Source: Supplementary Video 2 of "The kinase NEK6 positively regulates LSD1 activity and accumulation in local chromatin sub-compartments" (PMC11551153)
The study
The authors ask how NEK6 affects LSD1, using reporter cells, phosphorylation assays, imaging of fixed and living cells, and purified proteins. One part examines the N-terminal intrinsically disordered region (IDR) of LSD1 (amino acids 1-191) in isolation.

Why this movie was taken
It is part of the basic in vitro description of the IDR. There are no cells. Recombinant LSD1 IDR fused to the fluorescent protein mVenus, made in E. coli, forms micrometre-scale droplets when salt is lowered and a crowding agent (PEG) is added. The movie is one of three similar bright-field recordings of such droplets. It is a single greyscale panel without fluorescence, so contrast comes only from the optical properties of the droplets and any focus differences. The file has 25 frames of 100 by 100 pixels. Frame interval, scale, and the exact protein and buffer concentrations for this recording are not stated.

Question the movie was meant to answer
How do individual IDR droplets behave over time, in position, shape, size and relation to their neighbours, and what does that suggest about their material state?

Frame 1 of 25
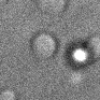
The LSD1 IDR has already separated from solution into a protein-rich phase, and the droplets here sit in a protein-poor surround. In the full enzyme, this flexible N-terminal tail leads into the folded SWIRM and catalytic domains; SWIRM is placed from about residue 172 in other work [PMC12612597], so the end of the 1-191 fragment may reach its edge. Here the fragment is isolated and fused to mVenus, so neither the complete folded domains nor any cellular partner is needed for condensation under these crowded conditions. Many weak, transient contacts between chains probably hold the dense phase together. Lowering salt unscreens charges, suggesting an electrostatic contribution, and in other work swapping the acidic patch at residues 161-170 for basic residues strengthens IDR condensation [PMC12612597]. PEG favours condensation by excluded volume.

The recording tests whether the droplets behave as liquids. Liquid droplets should diffuse, fuse on contact and round up under surface tension, whereas gels or aggregates would stick and keep irregular outlines.

At this moment the droplets are separate. A large, nearly round one lies close to a compact, strongly refracting one, with a clear gap between them, and fainter bodies lie around the pair, some cut off by the field edge. The rounded outlines fit a surface-tension-dominated liquid, but one frame cannot exclude a droplet that has since hardened. The compact body's intense centre and broad surround probably reflect its height relative to focus and its lensing, so they do not show that it is denser, and its apparent size is uncertain.

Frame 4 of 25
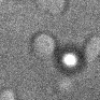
The compact droplet is freely suspended and moves toward its large round neighbour. It creeps at first and covers most of the distance in the last frame step. The large droplet and the one at the field corner barely shift, so stage drift cannot explain the move. Those two may be resting on the glass, while the compact one floats at another height. Uneven steps suit Brownian motion, but local flow is possible, and so short a track cannot show attraction.

The compact droplet's surround now overlaps the large droplet's rim, but this is overlap in projection and does not prove contact. Both keep their rounded form, with no neck or joint outline, so fusion has not begun. The droplet beyond the compact one shows more of itself, through its own movement or unmasking by the departing surround.

The faint spot beside the compact droplet travels with it at nearly constant spacing, so what I earlier counted as a separate body may be an attached droplet or an optical ghost.

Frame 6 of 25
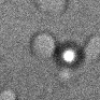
The compact droplet is still wandering through the fluid and now slides into the space between its two larger neighbours. It takes short steps over both intervals, moving about as far toward the large droplet as along its flank. So mixed a path fits thermal motion or weak flow and gives no clear sign of a direct pull.

Its refracting centre contracts by about a sixth in area, nearly all of it in the last interval, and its surround tightens slightly, both staying round. Dissolution or loss of protein to a neighbour could shrink a droplet, but a change in height is more likely, because so quick a change in both features is what a droplet nearing focus would show. If it is sinking toward the plane of its neighbours, real contact becomes possible. There is still no neck or merged outline, although the surround now meets the edges of both neighbours.

The faint spot has closed about a quarter of its distance to the compact droplet while staying on the same side, so the constant spacing I noted earlier no longer holds. A rigidly attached droplet is now less likely, leaving an independent droplet or a focus-dependent ghost.

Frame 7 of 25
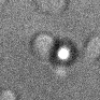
The compact droplet moves back against the large round droplet and away from the neighbour on its other side. It had seemed to touch that neighbour, but now a clear gap has opened with no tether and no pulled-out edge. Either the two never met, being at different heights, or any contact was too weak to hold, so there is no sign of the sticking expected of an aggregate.

The large droplet's interior now looks pinched into a teardrop where the compact droplet's dark surround crosses it. Its far rim stays round and in place, so this is probably optical masking. A droplet being drawn into fusion should show a neck, and the refracting centre remains separate and round.

That centre has stopped shrinking, which argues against steady dissolution. The faint spot has shifted in much the same direction, keeping nearly the same spacing, so a linked droplet or a ghost is again more plausible than an independent one.

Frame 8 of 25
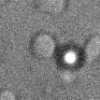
The compact droplet reverses again, backing away from the large round droplet and returning toward the neighbour on its other side, where its dark surround once more meets that droplet's edge. Alternating between two neighbours over successive frames fits thermal wandering better than steady flow or a sustained pull from either one.

The large droplet's interior changes from a teardrop to a broad, slightly oval form as the compact droplet withdraws, while its far rim stays in place. This supports the masking explanation. A liquid surface relaxing after a real dent could look similar, but no neck or tether links the two, and the compact droplet's centre remains round and about the same size. There is therefore no evidence of fusion or lasting adhesion, though without proven contact this says little about whether the droplets could fuse.

The faint spot again follows the compact droplet at nearly the same spacing, further favouring a linked droplet or an optical ghost over independent diffusion.

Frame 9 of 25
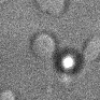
The compact droplet keeps wandering, now sliding out of the space between its two larger neighbours, mostly along the large round droplet's flank rather than toward either one. The direction has changed again, which fits thermal motion better than a sustained pull, though local flow remains possible. Its dark surround still meets the edges of both neighbours, but no neck or shared outline forms, so there is still no evidence of fusion.

The refracting centre is slightly longer along the line of travel. Blur from movement is a poor explanation, because the longer step into the previous frame left the centre nearly round. Stretching by adhesion is also unlikely, since the long axis points well away from the large droplet. Uneven lensing is more plausible, though a small real deformation cannot be excluded from one frame.

The faint spot moves the same way but less far, so its gap narrows. That again weakens the case for a rigidly attached droplet, leaving a loosely associated neighbour or a focus-dependent ghost. The droplet at the field edge shows a fuller rim, probably from a small change in position or height rather than growth.

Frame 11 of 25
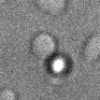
The compact droplet leaves the space between its two larger neighbours and slides beneath the large round one, with a short step and then a much longer one. Its gap from the neighbour at the field edge reopens with no strand between them, and both neighbours stay in place. Any contact there was again too weak to hold it, if the droplets met at all. The uneven steps still fit Brownian motion, though intermittent flow is possible.

The dark surround now cuts across the large droplet's lower flank, but there is no neck or shared outline, so fusion is still not seen.

The refracting centre grows more oval, now lengthened across the direction of travel. Its long axis has hardly turned while both the direction of travel and the bearing of the large droplet have changed, which argues against motion blur and against a pull from the neighbour. Because the surround is also weakest at one end of that axis, beside the faint spot, uneven lensing is the likelier cause, though a real deformation cannot be excluded. The faint spot follows both steps closely, making independent diffusion unlikely and leaving an optical ghost or a linked droplet.

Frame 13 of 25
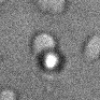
The compact droplet is still moving without merging. It takes a short step and then a longer one, mostly toward the large droplet, so their centres close by nearly a third as it slides beneath. The short-then-long pattern suits Brownian motion, but its sideways movement has kept the same sense since frame 8, so weak flow may contribute.

The large droplet now appears hollowed out where the compact one's surround overlaps it, while its far rim stays round and fixed. Pressing between two soft droplets could make such a dent. Masking by a droplet at another height is more likely, because the refracting centre remains separate and no neck forms even at this overlap. The lack of fusion therefore cannot be read as gel-like resistance.

The centre keeps nearly the same elongation and the same axis despite the uneven steps, which favours asymmetric lensing over a changing deformation. The faint spot follows on the same side at nearly the same spacing. A freely tumbling pair would probably turn, so an optical ghost is now somewhat likelier than a linked droplet.

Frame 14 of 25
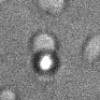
The compact droplet slides round the lower side of the large one until it lies almost directly beneath it, at nearly the same centre-to-centre distance. A droplet loosely touching its neighbour could skirt the surface this way, but one step along the rim is equally compatible with free diffusion at another height.

The large droplet keeps its far rim, and the hollow in its lower side shifts and flattens as the compact droplet moves. A hollow that follows the overlap supports masking over a lasting dent. No neck or joined outline forms, so the pair remains unfused.

The refracting centre is a little more elongated and now lies roughly in line with the large droplet. That alignment comes from the compact droplet having moved round its neighbour, because the long axis itself has hardly turned since frame 9. A stretch caused by contact should have swung with the neighbour's bearing, so uneven lensing still explains the oval better. The faint spot follows again and grows more diffuse, which favours a ghost over a linked droplet.

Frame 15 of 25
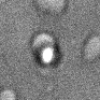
The compact droplet now moves almost straight into the large one, the closest approach so far and the first step that looks like possible early fusion. Its dark surround has faded on the facing side. On the outer flanks it runs into the large droplet's rim, so one oval outline nearly encloses both. When liquid droplets coalesce, the boundary between them opens and surface tension then rounds the joined body.

Overlap at different heights could still produce this. The large droplet's interior is reduced to a crescent curving round the compact one, as masking would predict, while its far rim stays in place. The refracting centre also remains distinct, so mixing is not shown. It is longer but no narrower, on almost the same axis as before rather than turned toward the large droplet, which fits lensing through two overlapping bodies better than stretching. If they have fused, the outline should become rounder and the droplets should not separate again.

The other droplets barely move, and the faint spot follows weakly, still consistent with a ghost.

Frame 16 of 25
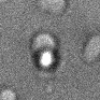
The compact droplet backs away from the large one, mostly straight out along the line it came in on, so the first frame after its closest approach does not support the early fusion I suggested. Once two liquid droplets join, surface tension should pull their shared outline shorter and rounder, but here it lengthens.

The large droplet's interior fills out from a thin crescent to a broad dome as the compact one retreats, while its far rim stays in place. This again favours masking by a droplet at another height, although a soft surface recovering from a dent could look alike. The refracting centre remains separate and is slightly less elongated, which fits either reduced overlap or relaxation.

Separation is not complete: the flanks still run together and the dark surround stays weak on the facing side. A touching or loosely adhering pair, or stalled fusion, therefore remains possible, and a clear gap in later frames would argue against them.

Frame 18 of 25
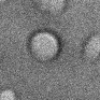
The compact droplet has most likely fused with its large neighbour, as expected of two liquid droplets. At first they still sit as a joined-looking pair, the compact one slightly farther out with a rounder centre. One frame later its refracting centre is gone, and a single round droplet, about a fifth wider than the large one was, sits almost exactly at the large one's position. Opening of the boundary and rounding by surface tension both fit within one frame interval, too fast to show a neck. A gel would probably have kept a lumpy joint.

The compact droplet could instead have drifted out of focus, but the wider rim on every side argues against that. If both outlines belong to bodies of similar shape, the gain in width means nearly twice the volume. The sister recordings show the same switch: a strongly refracting droplet sits against a flatter one, then within one frame a single round droplet remains. The frames spent side by side may be slow drainage of the dilute film between them, or the droplet may still have been sinking to its neighbour's height. The loss of strong lensing fits a suspended droplet joining one that rests at the focal plane, probably on the glass. The faint spot that travelled with the compact droplet disappears with it, supporting a ghost.

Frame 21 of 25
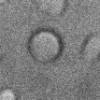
The fused droplet holds its round shape over three more frames, as a liquid drop would once surface tension has brought it to its smallest outline. Its radius stays the same within the uncertainty of its blurred rim. It develops no notch or lobe and hardly moves, and the compact droplet does not reappear beside it. That persistence strengthens fusion over a brief loss of focus, although the compact droplet could still have drifted well above or below the plane.

The droplet's interior loses about half its contrast abruptly between frames 19 and 20, then stays low. One large neighbour that did not fuse fades sharply at the same step, while the small droplet at the field corner does not. Settling and spreading of the fused droplet alone would not dim a separate neighbour, so a small change in focus or illumination, felt differently by droplets of different height, is likelier. This is therefore not evidence of protein loss or continuing relaxation.

The very weak spot still visible nearby is a different body from the faint spot that travelled with the compact droplet. It has stayed at one place since the first frame, so it is no remnant of the merger; it may be a tiny droplet stuck to the glass.

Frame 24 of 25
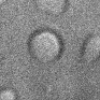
The fused droplet has reached a stable shape. Over three more frames it stays round, at almost the same size and place, and the compact droplet does not return. This is what a liquid drop does once surface tension has minimised its outline, and it gives no sign of rapid growth or dissolution. A gel that had already rounded could look just as still, so the liquid reading rests mainly on the earlier merger, which remains inferred because no neck was caught.

The interior regains some contrast, most clearly along its upper edge, so the fading seen at frame 20 was not the start of a lasting trend. Reversal fits small focus changes better than progressive spreading or protein loss. The rim stays weakest on the side where the compact droplet arrived, but the large droplet's rim was already weakest on that side in the first frames, before the two met. Uneven lensing or illumination therefore explains it better than a leftover joint.

The neighbours remain separate and nearly still, perhaps held on the glass, so they offer no further test of fusion. The weak stationary spot persists near the limit of detection, in the same place as ever.

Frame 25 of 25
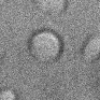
The fused droplet is at rest: over this last interval it keeps its round outline, size and place, and the compact droplet has not returned. Its neighbours also stay put and separate, with only slight changes in rim contrast of the kind seen between earlier frames. The weak rim on the side where the compact droplet arrived persists without a notch, so a leftover joint is unlikely.

The weak stationary spot is close to background here, as in several earlier frames, so its dimness marks no new event.

Taken together, the wandering, the apparent merger within about one frame interval and the lasting round shape suggest that the isolated LSD1 IDR forms liquid-like droplets whose chains probably rearrange readily. This movie offers one inferred fusion with no visible neck, but two sister recordings show the same rapid change from a pair to one round droplet. Fusion times in other condensates range from tens of milliseconds to a few seconds for droplets of about 3 micrometres radius [PMC8514506], so without a frame interval or length scale this merger gives no viscosity or surface tension. It also does not show how full-length LSD1 behaves in cells.

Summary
LSD1's N-terminal IDR, fused to mVenus, separates from solution into protein-rich droplets without the enzyme's complete folded domains or any cellular partner. Weak contacts between chains probably hold the dense phase together, favoured by low salt and PEG; in other work, reversing the charge of an acidic patch in the IDR strengthens condensation [PMC12612597]. Only frame numbers can be given as times.

In frame 1 the droplets are already formed and separate. From frames 1 to 14 one compact, strongly refracting droplet wanders between larger, nearly stationary neighbours. Its uneven steps and early reversals suit Brownian motion, although its sideways steps from frame 8 to 14 all run the same way, so weak flow may contribute. Its outline overlaps theirs repeatedly without visible fusion, though overlap in projection does not prove contact. It comes closest to the large droplet at frame 15, backs away slightly at frame 16, and stays beside it as a joined-looking pair at frame 17. By frame 18 the compact droplet has gone and one round droplet about a fifth wider remains, most likely because the two fused and surface tension rounded the product. It keeps that form through frame 25.

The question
The movie answers partly. One droplet moves freely while its neighbours hardly shift. Size and shape stay roughly constant until frame 18, apart from apparent changes probably caused by height, lensing or overlap: the compact droplet's centre becomes oval, but its long axis does not follow the bearing of its neighbour. The key evidence is the change from a pair to one larger round droplet between frames 17 and 18, and its stability to frame 25. With no sticky clusters or lumpy joint, this supports a liquid-like state.

Fusion is inferred, since no neck was caught. Departure from focus is unlikely, because the outline widens on every side, and the two sister recordings, which the authors also describe as coalescence events, show the same one-frame change. Without time or length scale the event gives no viscosity or surface tension, and it says nothing about full-length LSD1 in cells.

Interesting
1. The pair overlaps over several frames before merging quickly. A draining film or charged droplet surfaces could delay fusion, but the droplets may simply have been at different heights. Confidence is low to moderate. Fast three-dimensional imaging or controlled contact in optical tweezers, across salt concentrations, would separate these.

2. The fused droplet widens on all sides, yet its centre moves by only about a tenth of its radius toward where the compact droplet lay. I am fairly sure of the observation, less of its cause. If its shape is unchanged, the widening means nearly twice the volume, so a negligible contribution from the compact droplet is unlikely. The large droplet is more probably pinned to the glass, or the compact one merged from above. In one sister recording a small surface droplet likewise ends as a larger one in its original place. Confocal stacks of mVenus would show contact angles and test volume conservation.

3. The compact droplet roams while the others stay put, suggesting suspended and surface-wetting populations of the same protein. Confidence is moderate. Comparing passivated and bare glass, with tracking and side views, would test this; FRAP could check whether the stationary droplets have hardened.

